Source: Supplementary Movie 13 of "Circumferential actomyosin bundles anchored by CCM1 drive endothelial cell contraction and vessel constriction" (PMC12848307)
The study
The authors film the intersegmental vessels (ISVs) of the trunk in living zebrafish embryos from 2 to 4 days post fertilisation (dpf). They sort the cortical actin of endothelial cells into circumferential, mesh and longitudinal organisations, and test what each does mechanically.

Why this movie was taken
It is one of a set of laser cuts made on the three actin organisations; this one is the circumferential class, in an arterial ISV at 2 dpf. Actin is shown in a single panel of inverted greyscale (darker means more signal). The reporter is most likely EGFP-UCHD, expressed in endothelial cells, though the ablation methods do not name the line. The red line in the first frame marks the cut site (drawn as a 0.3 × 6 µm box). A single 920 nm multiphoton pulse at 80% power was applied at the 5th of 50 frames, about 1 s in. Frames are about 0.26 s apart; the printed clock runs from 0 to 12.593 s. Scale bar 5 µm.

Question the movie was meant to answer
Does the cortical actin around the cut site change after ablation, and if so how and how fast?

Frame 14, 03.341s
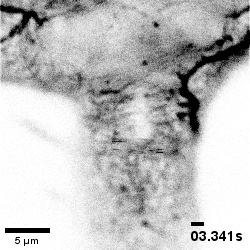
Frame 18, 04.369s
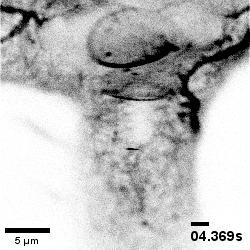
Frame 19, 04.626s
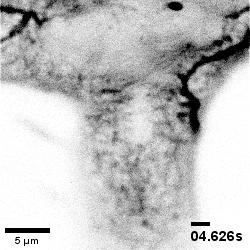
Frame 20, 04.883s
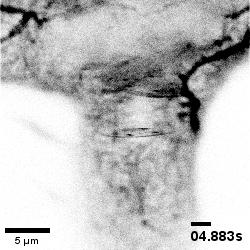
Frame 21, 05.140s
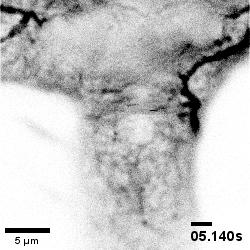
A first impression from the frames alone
Gap widens more than the flanks separate, with no actin piling up at its edges. The strip grows from about 2 µm to nearly 4 µm at its far part over about 5 s, while the flanks part by only about 1 µm in all (values from the notes). The edges stay pale and soft, with no dense rim. Pure retraction of intact stumps might be expected to concentrate actin at the edges. Progressive F-actin loss or severing from the cut ends, perhaps favoured by lost tension, is a plausible second process. Defocus could soften and exaggerate it.

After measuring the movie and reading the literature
Part of an actin hole outgrows its flanks
In one laser-cut zebrafish vessel cell, the lower half of the hole in the actin layer widens about four times more than the actin beside it moves apart, but the film cannot tell whether actin is breaking down, is squeezed very close to the edge, or moves out of focus.

Gap width after a laser cut is often read as tension. In this one movie, the reading is only partly safe. The evidence against a strong version comes first. Re-measured from a frame without blood cells, the top of the gap widens no more than its flanks separate, and by f25-31 the lowest part has narrowed again. My first baseline had overstated both the excess and the early signal loss.

What remains is specific. In the lower half of the gap, 2 of 4 bands widen by about 0.8-1.4 µm at f15-f19, while adjacent actin parts by 0.2-0.3 µm; a third band shows a weaker excess. The tracker is able to see more: applied to a synthetic retraction, it recovered the imposed 0.6-0.8 µm. The mesh and longitudinal cuts show no comparable growth in 0 of 6 bands, even though they fade too.

The lack of a dense rim is visible but says little. A simulated retraction that conserves all signal gave edge densities of only 0.90-1.15. Signal between flank landmarks is nearly conserved at f15 in three bands (0.93-0.96) and lower in one (0.85). By f25-31 it is 0.62-0.78, but the reference regions have fallen to 0.57-0.81 by then. Loss beyond the general fade is therefore clear in one band only.

That general fade is itself unusual. The actin pattern well away from the cut changes (correlation about 0.6 by f25-31), whereas the controls keep theirs (0.84-0.94). The cortex could have tilted or bulged out of the focal plane, which fits the rounded disc and the better-preserved walls. Uniform blur alone does not reproduce the width. Or cortical actin could have been dismantled quickly, as laser-damaged cultured cells do through calcium (PMC5140269). A very steep strain at the edge is a third option. I favour axial motion slightly, and none is tested. Cofilin and lost tension as causes are conjecture.

The source paper shows the hole in Fig. 5f and plots its opening as recoil velocity from hand-traced edges. Flank landmarks are not compared in the passages, peer review or supplement searched. Ablation studies elsewhere already treat depolymerisation as a confounder of retraction and exclude such cases (PMC11518831; PMC4559901). What is left as new is one example in a zebrafish vessel. It does not challenge the paper's ranking of tension: this cut does open while the two contrasts do not. A z-stack with a membrane marker and calcium reporter, over several circumferential cuts, would decide.

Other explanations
1) Axial motion or local bulging (about 0.4). For: pattern decorrelates far from the cut; the centre dims more than the side walls; the hole becomes a pale disc with faint arcs. Against: uniform blur up to sigma 6 px gives at most 2.7 µm where 3.5-3.8 is seen; a curved local bulge is not excluded. Wall width changes are too noisy to help (12.9 pre-cut, 12.6 at f7-11, 13.2 at f25-31).
2) Real actin disassembly, local or through calcium (about 0.25). For: fast loss after laser damage is known. Against: early signal loss is clear in only 1 of 4 bands; no calcium or cofilin readout; stress fibres were much less affected in that work.
3) Pure retraction with strain confined close to the edge (about 0.2). For: displacement is larger near the cut; signal is nearly conserved at f15 in 3 of 4 bands (0.93-0.96). Against: strips touching the edge move too little; signal drops in the third band.
4) Bleaching or threshold effects (about 0.15 together). For: the starting width and the top band depend on which baseline frames are used. Against: the same measure shows no growth on controls that fade.

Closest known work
Nearest: PMC11518831 (opened), in vivo actin cuts in C. elegans spermatheca; asks whether fibres depolymerise rather than retract and excludes four animals that kept shortening. Left as new: one zebrafish endothelial example where gap and flank movement are compared directly, without a cause.
PMC4559901 (opened): laser-cut stress fibres still retracting above 0.01 µm/s by 80 s deemed to depolymerise and excluded; same concern, single fibres in cultured cells.
PMC5140269 (opened): laser ablation triggers calcium-mediated loss of cortical actin in cultured cells, complete in under 30 s; similar speed to the field-wide change here, but no calcium or ER signal is available.
PMC5371431 (opened): C. elegans cortical cuts open in under 10 s, treated as elastic; actin at borders only occasional, so no rim is ordinary.
PMC4714978 (opened): ADF/cofilin removes non-contractile stress fibres and spares contractile ones; not at cut ends in seconds.

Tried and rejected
F7-11 percentile baseline: contaminated by blood-cell flashes, replaced by clean frame 9; the earlier claims of excess in 4 of 4 bands and of strong early signal loss are withdrawn. 20th-percentile windows against a single frame lower every region (references 0.69-0.87 at f13-17), so single-frame ratios at f15 and f19 are preferred; below-cut references there scatter (0.77-1.09). Missing rim as proof of loss: rejected by the synthetic control. First gap box misplaced; corrected from the red line. Vessel-wall dilation: noisy. Spectral defocus test: did not separate blur from loss. Strip tracking in rows 104-118 after f19: false matches. Unregistered pattern projection replaced by registered correlation. Duplicate frames: none.

